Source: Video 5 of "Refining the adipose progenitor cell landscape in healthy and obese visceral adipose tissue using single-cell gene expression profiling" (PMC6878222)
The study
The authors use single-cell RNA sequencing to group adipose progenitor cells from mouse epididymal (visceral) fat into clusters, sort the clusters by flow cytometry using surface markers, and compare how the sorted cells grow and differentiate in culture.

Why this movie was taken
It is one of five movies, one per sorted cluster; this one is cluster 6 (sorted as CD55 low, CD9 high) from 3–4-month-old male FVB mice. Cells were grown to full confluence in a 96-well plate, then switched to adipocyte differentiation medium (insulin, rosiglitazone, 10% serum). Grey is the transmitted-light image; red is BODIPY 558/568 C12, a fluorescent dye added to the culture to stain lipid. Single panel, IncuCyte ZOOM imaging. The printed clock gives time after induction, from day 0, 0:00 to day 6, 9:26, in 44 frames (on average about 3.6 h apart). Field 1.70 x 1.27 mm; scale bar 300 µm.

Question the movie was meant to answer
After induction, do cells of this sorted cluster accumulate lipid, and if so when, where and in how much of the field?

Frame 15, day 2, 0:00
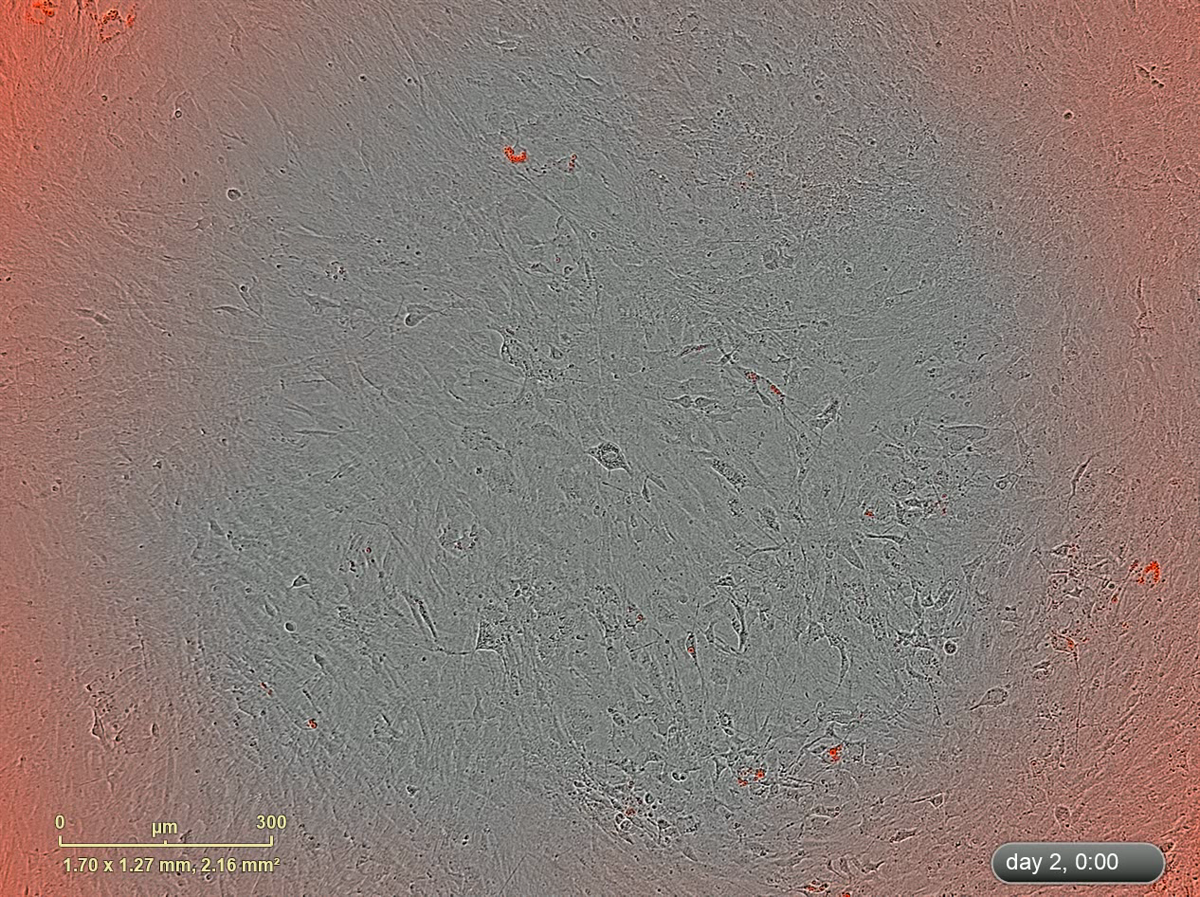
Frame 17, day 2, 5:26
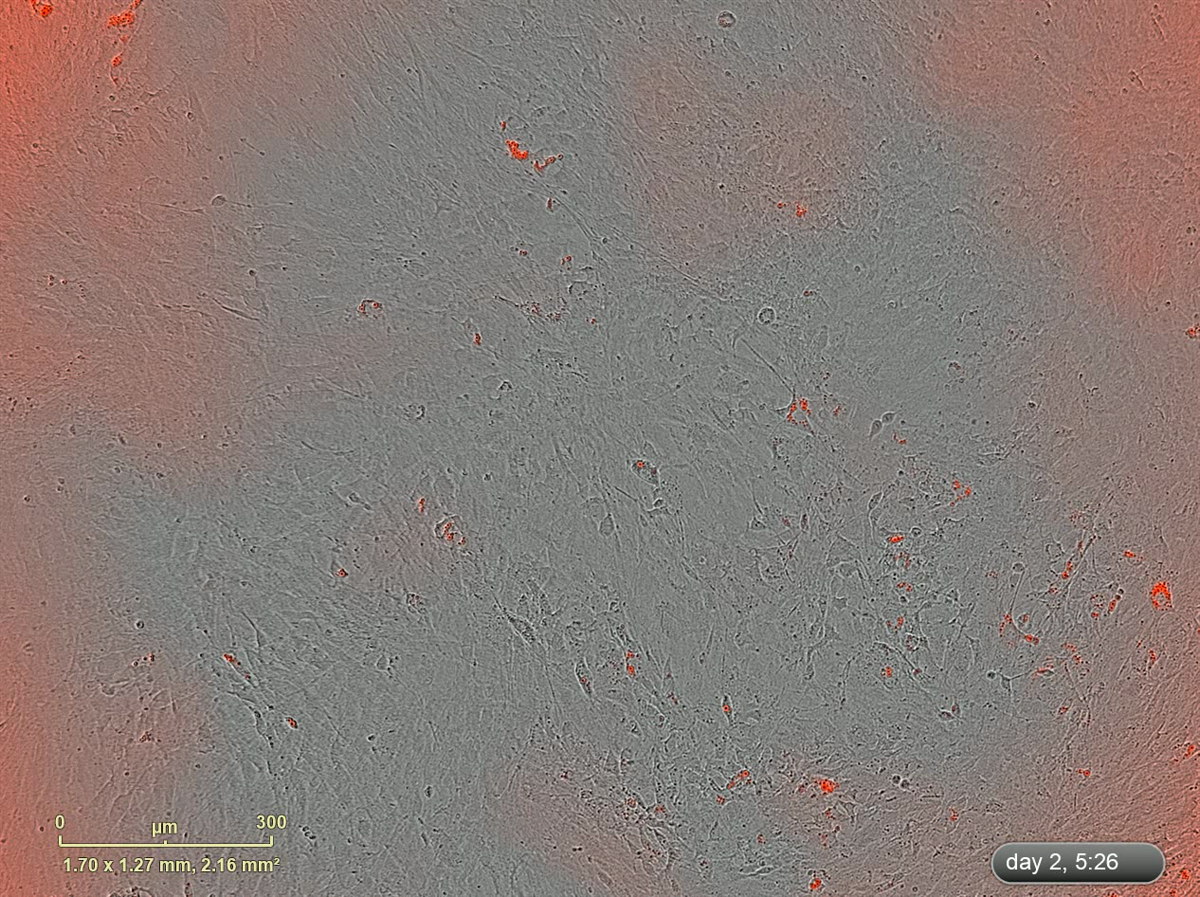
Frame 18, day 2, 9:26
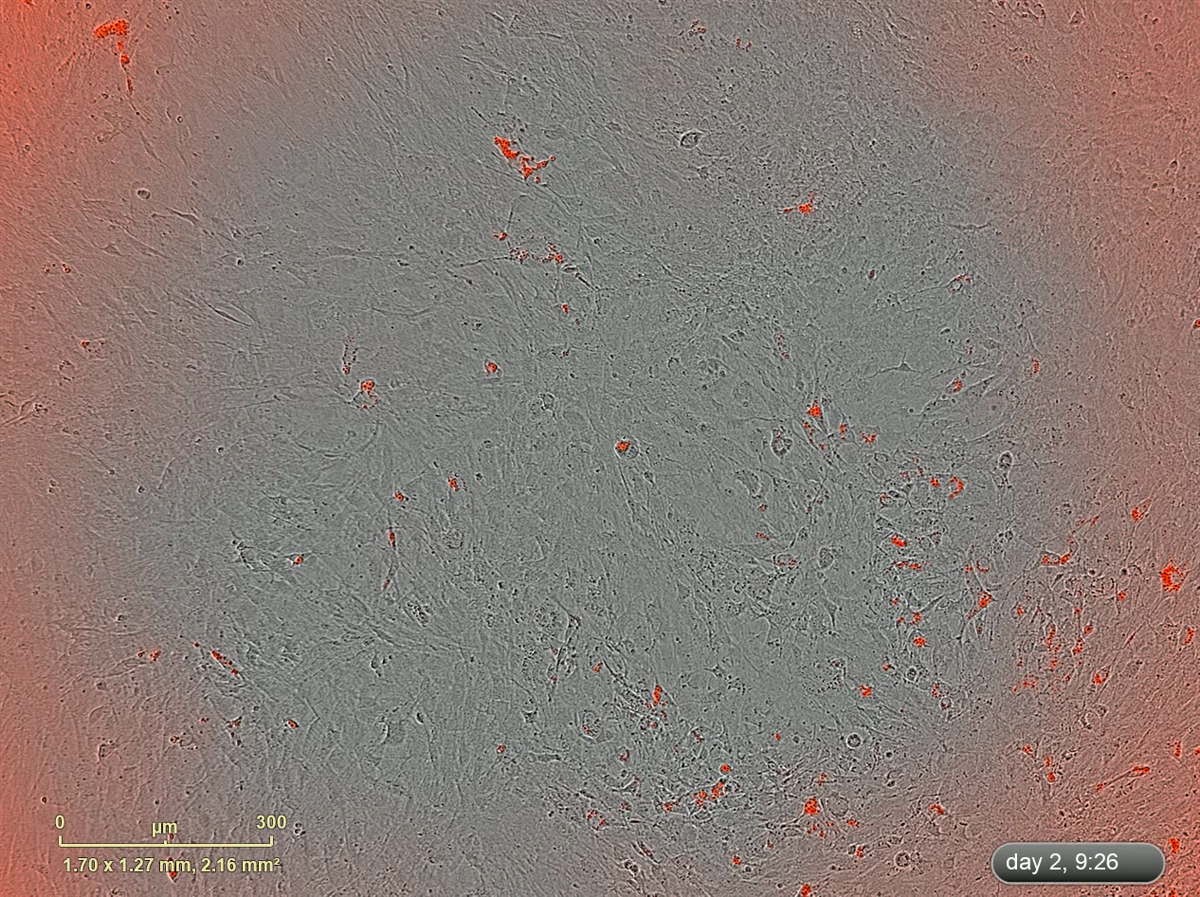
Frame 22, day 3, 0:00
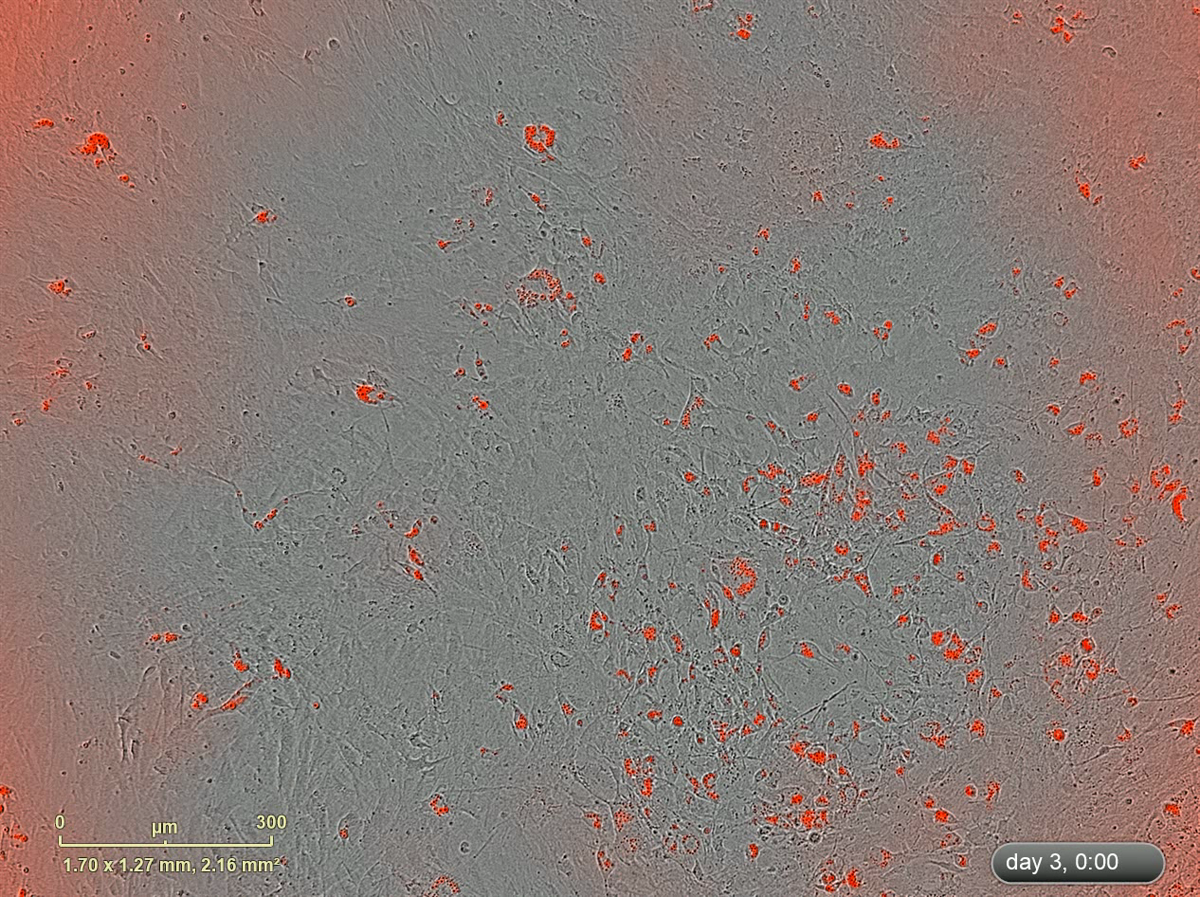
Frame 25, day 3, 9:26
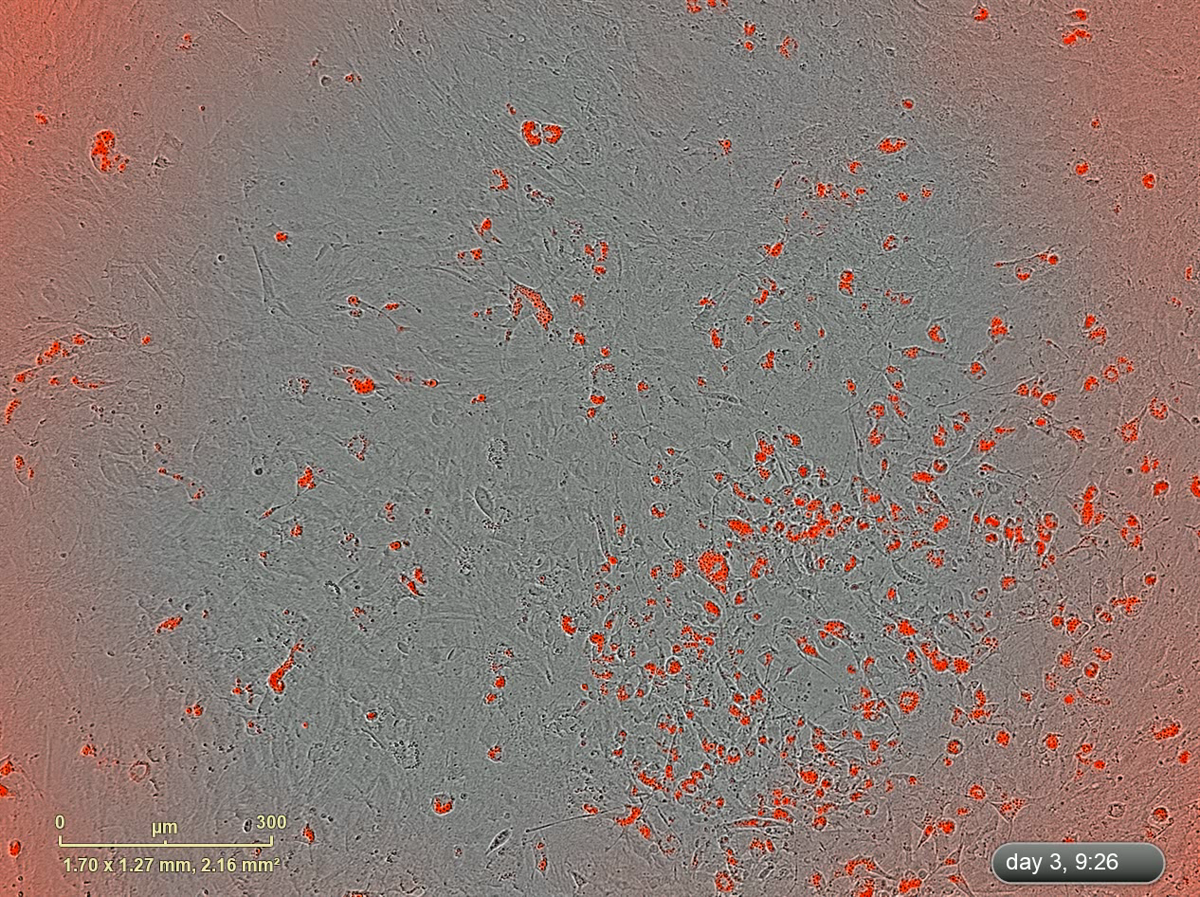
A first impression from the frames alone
Adipogenic conversion stays in a bounded domain, with aligned flat sheet still unconverted on both sides. Seen in frames: BODIPY-positive, granule-filled cells appear and persist densely in one region. The aligned cells at upper left stay mostly negative, and so does the strip of aligned cells in the extreme lower-right corner, only a few cell widths from the cluster. The corner lies under BODIPY haze, but transmitted light also shows few granule-filled cells there. Established knowledge: cell spreading, tension and density regulate PPARγ-driven adipogenesis in other systems. Inference: a boundary that lasts for days in shared medium fits local tissue order (aligned, tense sheet versus disordered cells), clonal patches, or inhibitory neighbours better than a spreading diffusible inducer.

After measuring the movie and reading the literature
Fat cells form one lasting dense patch
In one confluent sheet of mouse fat precursor cells, fat-filled cells appear mainly in one half-square-millimetre patch that keeps its place for over three days, but the patch has no proven second border at the corner, and the starting alignment of the cells does not predict where it forms.

What came out against the finding. The aligned-sheet explanation failed its test, and the second, lower-right border is not established. Local density, lineage, tension and well position could not be tested.

What is seen. Lipid-filled cells become common in one part of this field. At day 3, 9 h the lower-right quadrant holds 149 of 272 BODIPY objects. The upper-left sheet holds 7 where 79 would be expected at domain density. The zone covers about 0.45 mm2, and its overlap with its day-3 outline is 0.65-0.80 (Jaccard) until day 6. Granules in transmitted light agree with the red, so haze did not make the pattern.

What is not seen. At frame 10 there is no lipid domain; it is dense from frames 20-22. The strip in the lower-right corner holds 4-8 objects. That is below domain density at p<0.05 in only 2 of 7 frames, and above the upper left in 6 of 7. Its red area is lower than the domain's, so it may be sparser, but "unconverted on both sides" is too strong. The map also blurs: correlation with day 3 falls to 0.58.

Does alignment predict it? Much visible disorder comes after cells have rounded, so I measured orientation order on day 0. Three hand-chosen boxes lean the reader's way, but the whole field gives r 0.01, unchanged at other scales. A planted moderate dependence would have been found; a weak one would not. No other movie is negative; two lean positive.

Repeats. Lipid is patchier than random at mid-movie in 4 of 4 other movies, but late in only 2 of 4. Only cluster 4 is as strongly patched, in its upper right. With one movie per cluster, nothing here is specific to cluster 6.

Best account, inferred. Cultures seeded at 1,000 cells and induced at confluence probably differ locally in crowding and descendants. Density promotes adipogenesis, clones differ, and the authors stress density. My image stand-in, starting texture, related to later lipid in only 1 of 5 movies, so the movies do not show this cause. Inhibitory neighbours and well-scale effects remain open.

In print. Fig 5B displays a dense BODIPY patch beside sparse tissue; Fig 4 shows no cultures. The passages read do not discuss patches. The closest opened paper, PMC2890586, shows density control between wells. What remains new is a description of one stationary zone. I rate it ordinary patchy adipogenesis.

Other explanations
1. Aligned sheet resists conversion (first reader), about 10%. The needed test came out against it: day-0 coherency vs lipid r 0.01, p 0.94, and r -0.08 to 0.04 at other scales. Planted negative dependence of weight 0.3 was found in 80% of trials and of weight 0.5 in all; correlations within about +/-0.30 cannot be told from chance. Negative in 0 of 4 other movies; positive and nominally significant in cluster 1 (late, r 0.36, p 0.016) and cluster 2 (mid, r 0.25, p 0.036), a check. For it: box means are 0.24 in the domain, 0.30 upper left, 0.38 strip. Tension was not measured.
2. Inhibitory neighbours or short-range signals, about 15%. CD142+ cells inhibit in a paracrine way; no marker here tests it.
3. Well-scale effects (meniscus, seeding swirl, well edge), about 15%. Zone position differs between movies, but position in the well is unknown; whole-well imaging could not be done.
4. BODIPY haze or display artefact, under 5%. Granules and red agree.
5. Spreading inducer from a focus, about 5%. Area grows only 0.41 to 0.56 mm2 over f22-f43; a brief early signal is not excluded.

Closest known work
Nearest: PMC2890586 (opened): mouse ASCs seeded densely are small and adipogenic, with RhoA/actin involved. Same: density and spreading control fat formation. Differs: compares wells, not zones in one well. Left as new here: only a time-lapse measure of one zone that stays put, without a cause.
PMC6878222 (source, opened): patchy lipid visible, not analysed.
PMC4501333 (opened): high seeding density primes human MSCs through ATF4 and C/EBPb; no spatial map.
PMC12901004 (opened): bovine MSC clones, 19% adipogenic; non-adipogenic clones grow faster; separate wells.
PMC8803606 (opened): CD142+ cells inhibit adipogenesis in a paracrine way, including across Transwells; no domains in the passages read.
PMC2663816 (opened, keyword passages): lipid varies between 3T3-L1 cells; no domain analysis found.
PMC8632106 (opened, keyword passages): live-imaging kinetics of ASC adipogenesis; no domain analysis found.
PMC5053290 (abstract only): MSC differentiation on aligned vs random fibres.

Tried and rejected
Strict absolute red threshold: missed haze and weak spots, replaced by local excess. Day-0 alignment as predictor: no relation here at several scales; two other movies lean positive. Gradient energy at start: main r 0.31, p 0.09; cluster 1 r 0.44, p 0.004; others none. Starting granularity: 1 of 5. Pre-red granule rise: 1 of 5. Strip as an unconverted border: significant in 2 of 7 frames, or 1 of 7 after merging. Persistent patchiness as a rule for all clusters: fails late in clusters 2 and 5. P values are uncorrected for multiple tests.

